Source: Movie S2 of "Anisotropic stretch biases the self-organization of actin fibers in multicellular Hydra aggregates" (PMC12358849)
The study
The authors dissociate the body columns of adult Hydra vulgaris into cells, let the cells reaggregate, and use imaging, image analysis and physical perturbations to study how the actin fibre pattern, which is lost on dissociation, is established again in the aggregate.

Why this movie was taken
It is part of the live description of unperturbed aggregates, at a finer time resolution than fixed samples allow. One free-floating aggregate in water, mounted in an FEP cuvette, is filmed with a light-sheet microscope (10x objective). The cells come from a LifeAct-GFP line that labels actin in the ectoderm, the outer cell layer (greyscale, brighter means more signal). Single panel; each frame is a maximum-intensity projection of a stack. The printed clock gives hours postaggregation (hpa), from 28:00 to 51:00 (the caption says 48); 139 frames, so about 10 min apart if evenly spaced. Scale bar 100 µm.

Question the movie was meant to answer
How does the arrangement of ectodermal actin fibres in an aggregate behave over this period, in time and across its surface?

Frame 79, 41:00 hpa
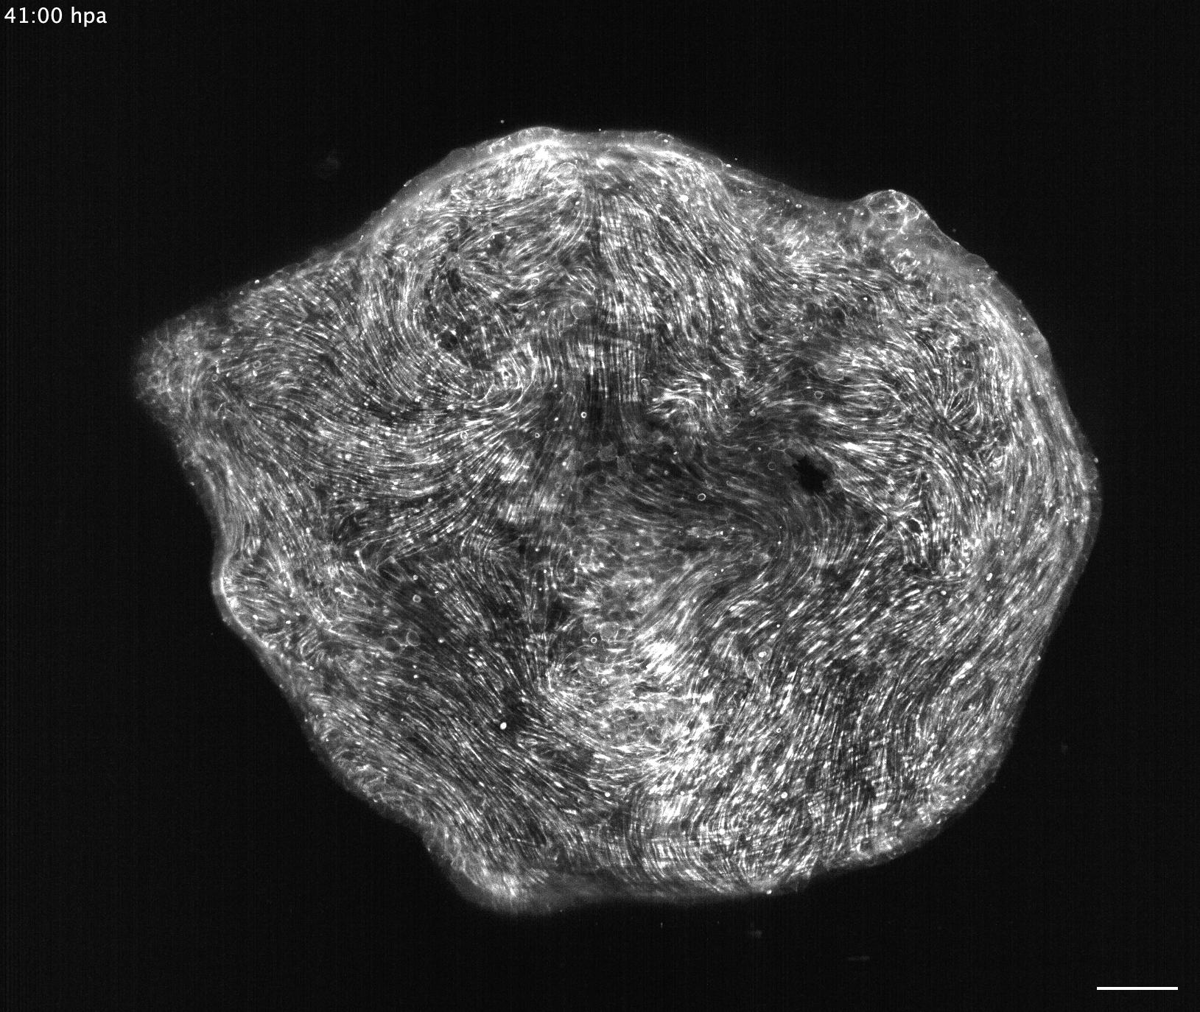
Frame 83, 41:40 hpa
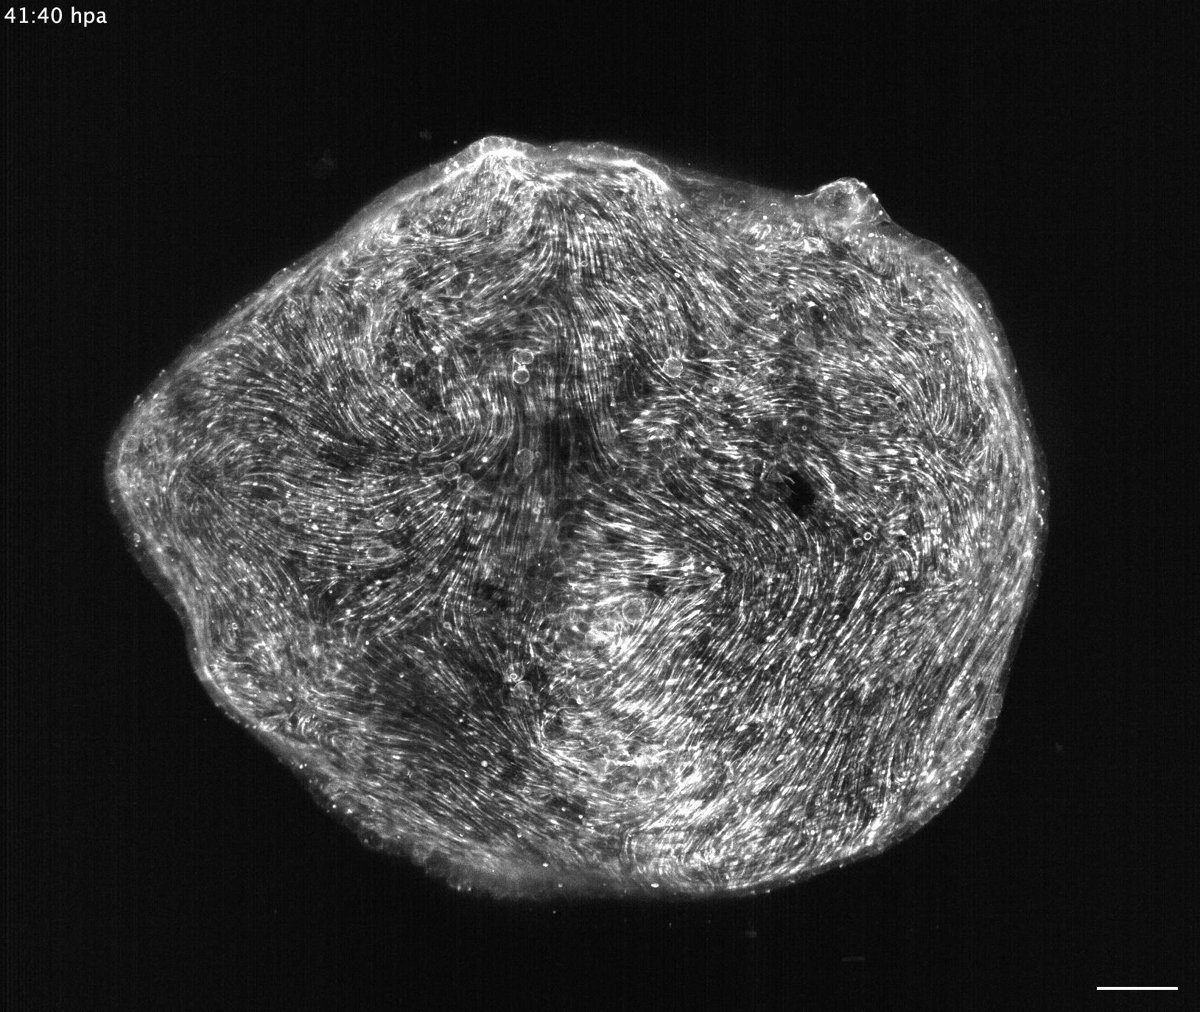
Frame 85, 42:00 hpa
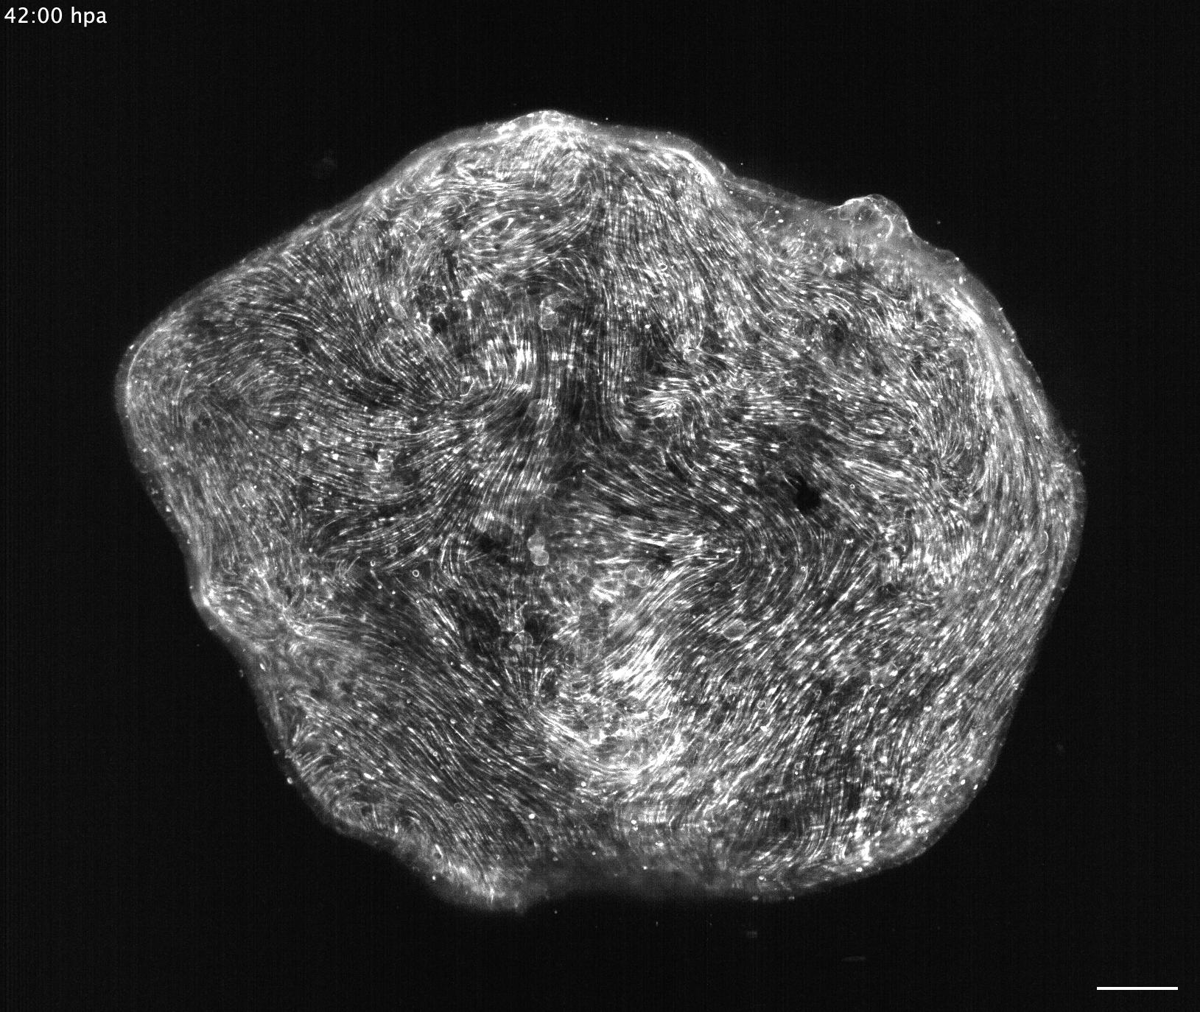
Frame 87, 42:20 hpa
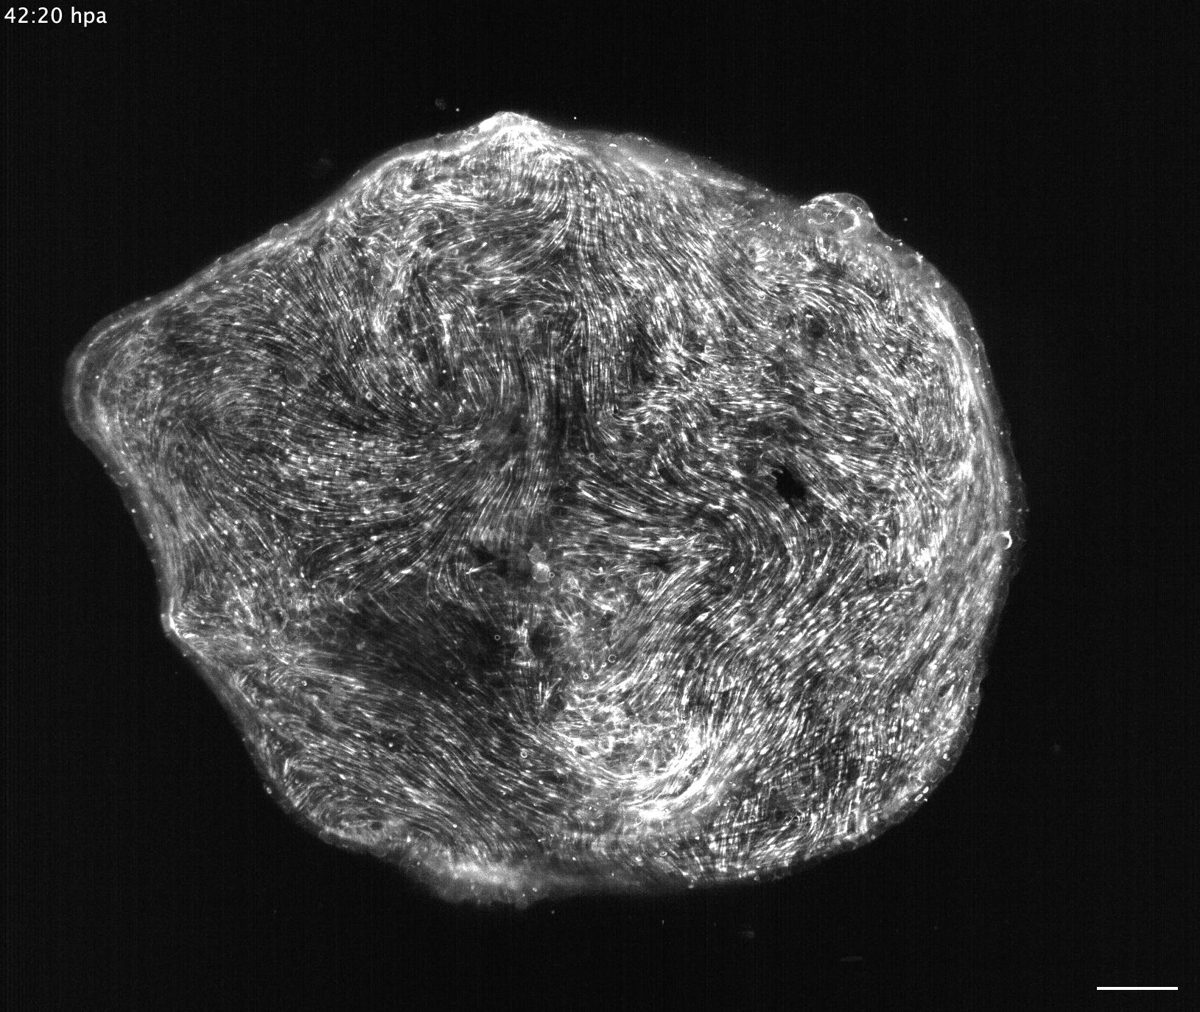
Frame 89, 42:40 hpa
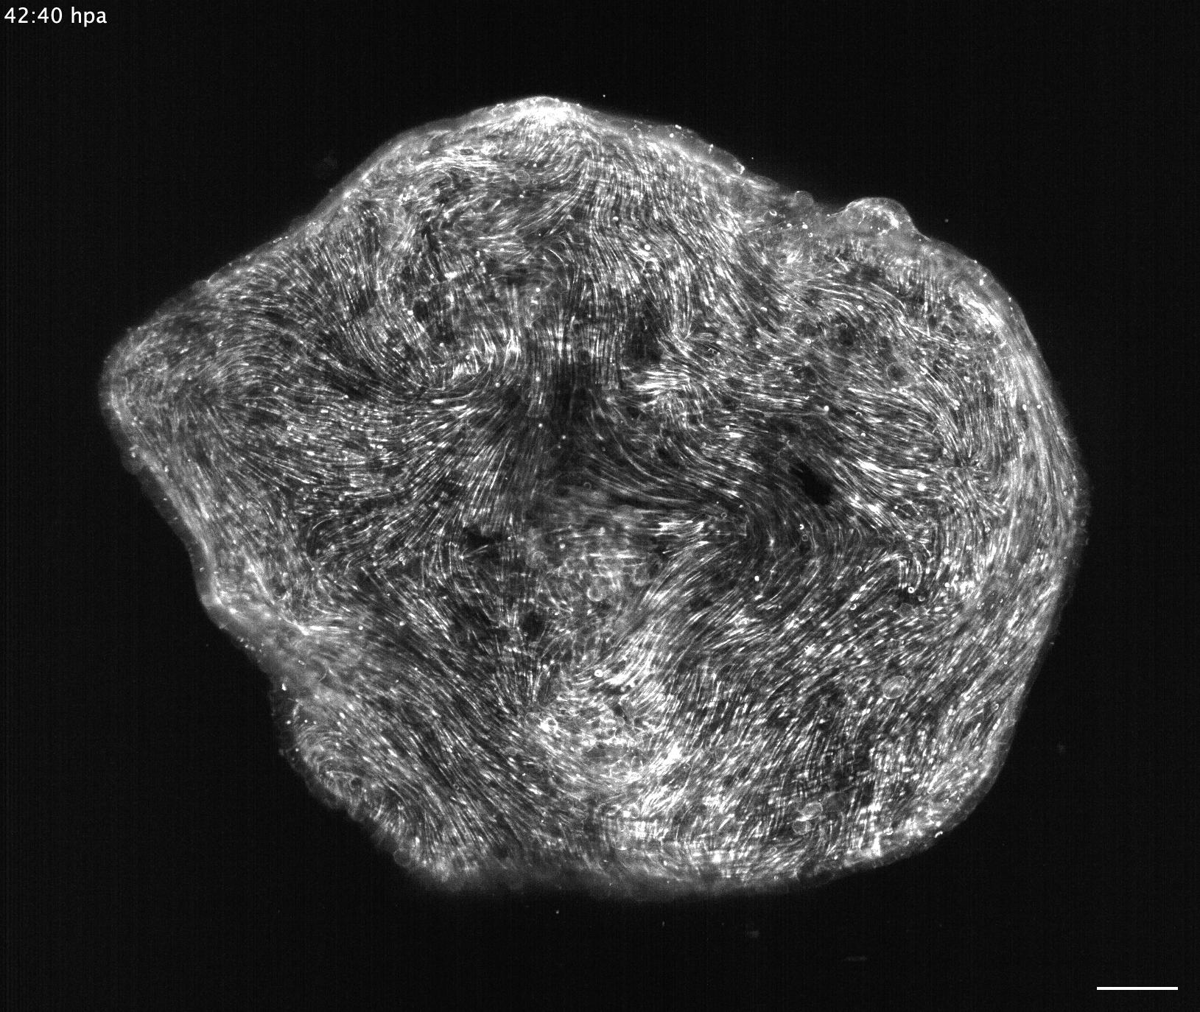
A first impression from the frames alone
Strong dimming pulses may recur at the same place every 30-40 min. Collecting the dimming events recorded in the notes gives 40:20, 41:00, 41:30, 42:10, 42:40, 43:10, 43:40 and 44:20. The intervals are all 30 or 40 min, and all events lie in roughly the same central region. Earlier events (31:30, 32:10, 33:40, 34:00) look less regular. Intact Hydra has neural and myoepithelial pacemakers that drive contractions on shorter time scales. A slow local rhythm in an aggregate without an obvious axis could mean that a pacemaker-like region has appeared, or that fluid and tissue load and relax mechanically. Two cautions apply: 10 min sampling can alias a faster rhythm, and the notes concentrated on frames with strong change.

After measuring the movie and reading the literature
Hydra aggregate dims in patches, rhythm unproven
In one filmed Hydra cell ball, patches of the actin-labelled skin darken briefly and recover, but the apparent 30-40 minute rhythm is not proven, because taking one picture every 10 minutes and picking out the dips gives almost the same spacing by chance.

A Hydra aggregate is a hollow ball of muscle-bearing epithelium. As its ectodermal actin fibres join into arrays, contracting patches can pull on their neighbours. The first reader saw dark patches near the centre at 40-44 hpa and suggested a 30-40 min local rhythm, perhaps a pacemaker.

What is missing comes first. Nothing here images calcium or samples faster than 10 min in a second free aggregate, so cause, aliasing and pacemaker cannot be tested. Everything below is one aggregate.

The dark patches are real. They are not explained by bleaching, duplicate frames or background. Of 50 patches, 38 are dark in a single frame. In 6 of 10 large events the fibre pattern before and after matches better than either matches the dark frame, so tissue deforms and returns; in 4 of 10 this is not seen. Seven of the eight listed times are genuine troughs at the tracked gap; at the eighth the gap is bright.

The regularity is weaker than it looks. Large events at frames 87, 90, 97 and 98 were left out; the full list of ten has intervals of 4,3,5,2,1,2,3,2,1 frames. Random noise has below-average minima every 34 min on average when sampled every 10 min. The patches shift, but listed events do share a broad region more than chance (21 of 28 pairs), partly because central events were chosen.

Evidence for a rhythm exists and should be stated. In this window the gap trace gives p=0.004 for 30-40 min power and p=0.008 for its run of troughs. But site and window were picked after looking: allowing for all sites, the run of seven has p=0.14. It is absent at the gap in frames 1-74 (p=0.71), absent in frames 100-139, and 0 of 2 other testable aggregates show it. Power for a 4 h rhythm is only 21-57% at 10-15% dips, so a short-lived one is not excluded.

The best-supported reading is irregular, brief, reversible deformation that grows as fibres mature: large events rise from 1 of 40 frames to 10 of 25 to 12 of 24. Intensity falls where optical flow expands (r=-0.49), but stretch in individual deep patches split 4/4 and is unproven; surface dimpling remains possible.

The source paper already mentions local reversible constrictions in this movie, untimed. In regenerating fragments, contraction-driven stretching events of 7+/-6 min have been counted at actin foci. So this is a reported kind of event plus an unproven rhythm.

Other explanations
1. A real local rhythm of about 35 min near the gap for about 4 h (about 12%). FOR: gap trace in 75-99, band p=0.004 and trough-run p=0.008; full-trace run of 7, single-site p=0.005; tissue-wide band ratio 1.63 (p=0.004) in 75-99, 1.36 (p=0.006) in 60-108, 1.18 (p=0.038) in 1-139; best site anywhere has a run of 8, global p=0.03. AGAINST: window and site were picked after looking; with all sites allowed a run of 7 has p=0.14 (0.80 and 1.0 at looser cuts), and the run of 8 becomes 0.19 and 0.45 for the longest run at looser cuts; nothing at the gap in frames 1-74 (band p=0.71, longest run 1) or in 100-139 (0.93); spectral peak p=0.069-0.11. POWER: a 25-frame train with 10% dips is found in only 21-23% of trials, 15% dips 40-57%; over 108 frames 62-79% and 85-94%. So a persistent rhythm with >=15% dips is unlikely, a short one is not excluded.
2. A faster rhythm aliased by sampling: not testable here (about 8%, overlapping rival 1). Known events last 7+/-6 min.
3. Optical cause, such as an inward dimple, focus or light-sheet shadow, for individual dims (about 15%). FOR: deepest patches register badly (frame 82: 0.19, 0.08) and look low in contrast. AGAINST: fibres stay visible and neighbours change shape. A dimple would also be reversible, so this is not excluded.
4. Whole-aggregate inflation/deflation (<5%): area rises smoothly with jitter.
5. A pacemaker region (<3%): no calcium reporter, no fixed origin shown.

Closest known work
Nearest: PMC11925399 (opened), regenerating Hydra fragments with LifeAct-GFP: recurring, transient local stretching at actin foci driven by ectodermal fibre contraction, 375 events of 7+/-6 min, large ones about 1 per hour at the future head. Same: brief, reversible, local, recurrent. Differs: fragments with an inherited axis, cell areas measured, never seen in ordered regions, no periodicity in the passages read. PMC12358849 (opened, source): reversible constrictions in this movie, untimed. PMC7452734 (opened by keyword only): contraction bursts in intact Hydra, no usable interval returned. PMC8664257, PMC3882753, PMC5698334: abstracts only. Left as new: only the counts and timing of dim patches in one aggregate; no established new phenomenon.

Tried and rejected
Whole-aggregate area and intensity as rhythm readouts: no period. Gap tracking past frame 108: tracker left the gap. Hump at 32-37 min in the first spectrum: with a shuffle null the peak is not significant, the preselected band is. Sliding 25-frame windows: the one starting at 75 ranks 6th of 115 overlapping windows, maximum at 72; removing the largest events leaves 1.44. Per-patch expansion and recoil: inconclusive. 'No shared location' was tested and withdrawn: listed events overlap more than chance. Late-frame counts were recomputed without frames 134-139, where background rises. Optical flow for area change covers 103 transitions only.

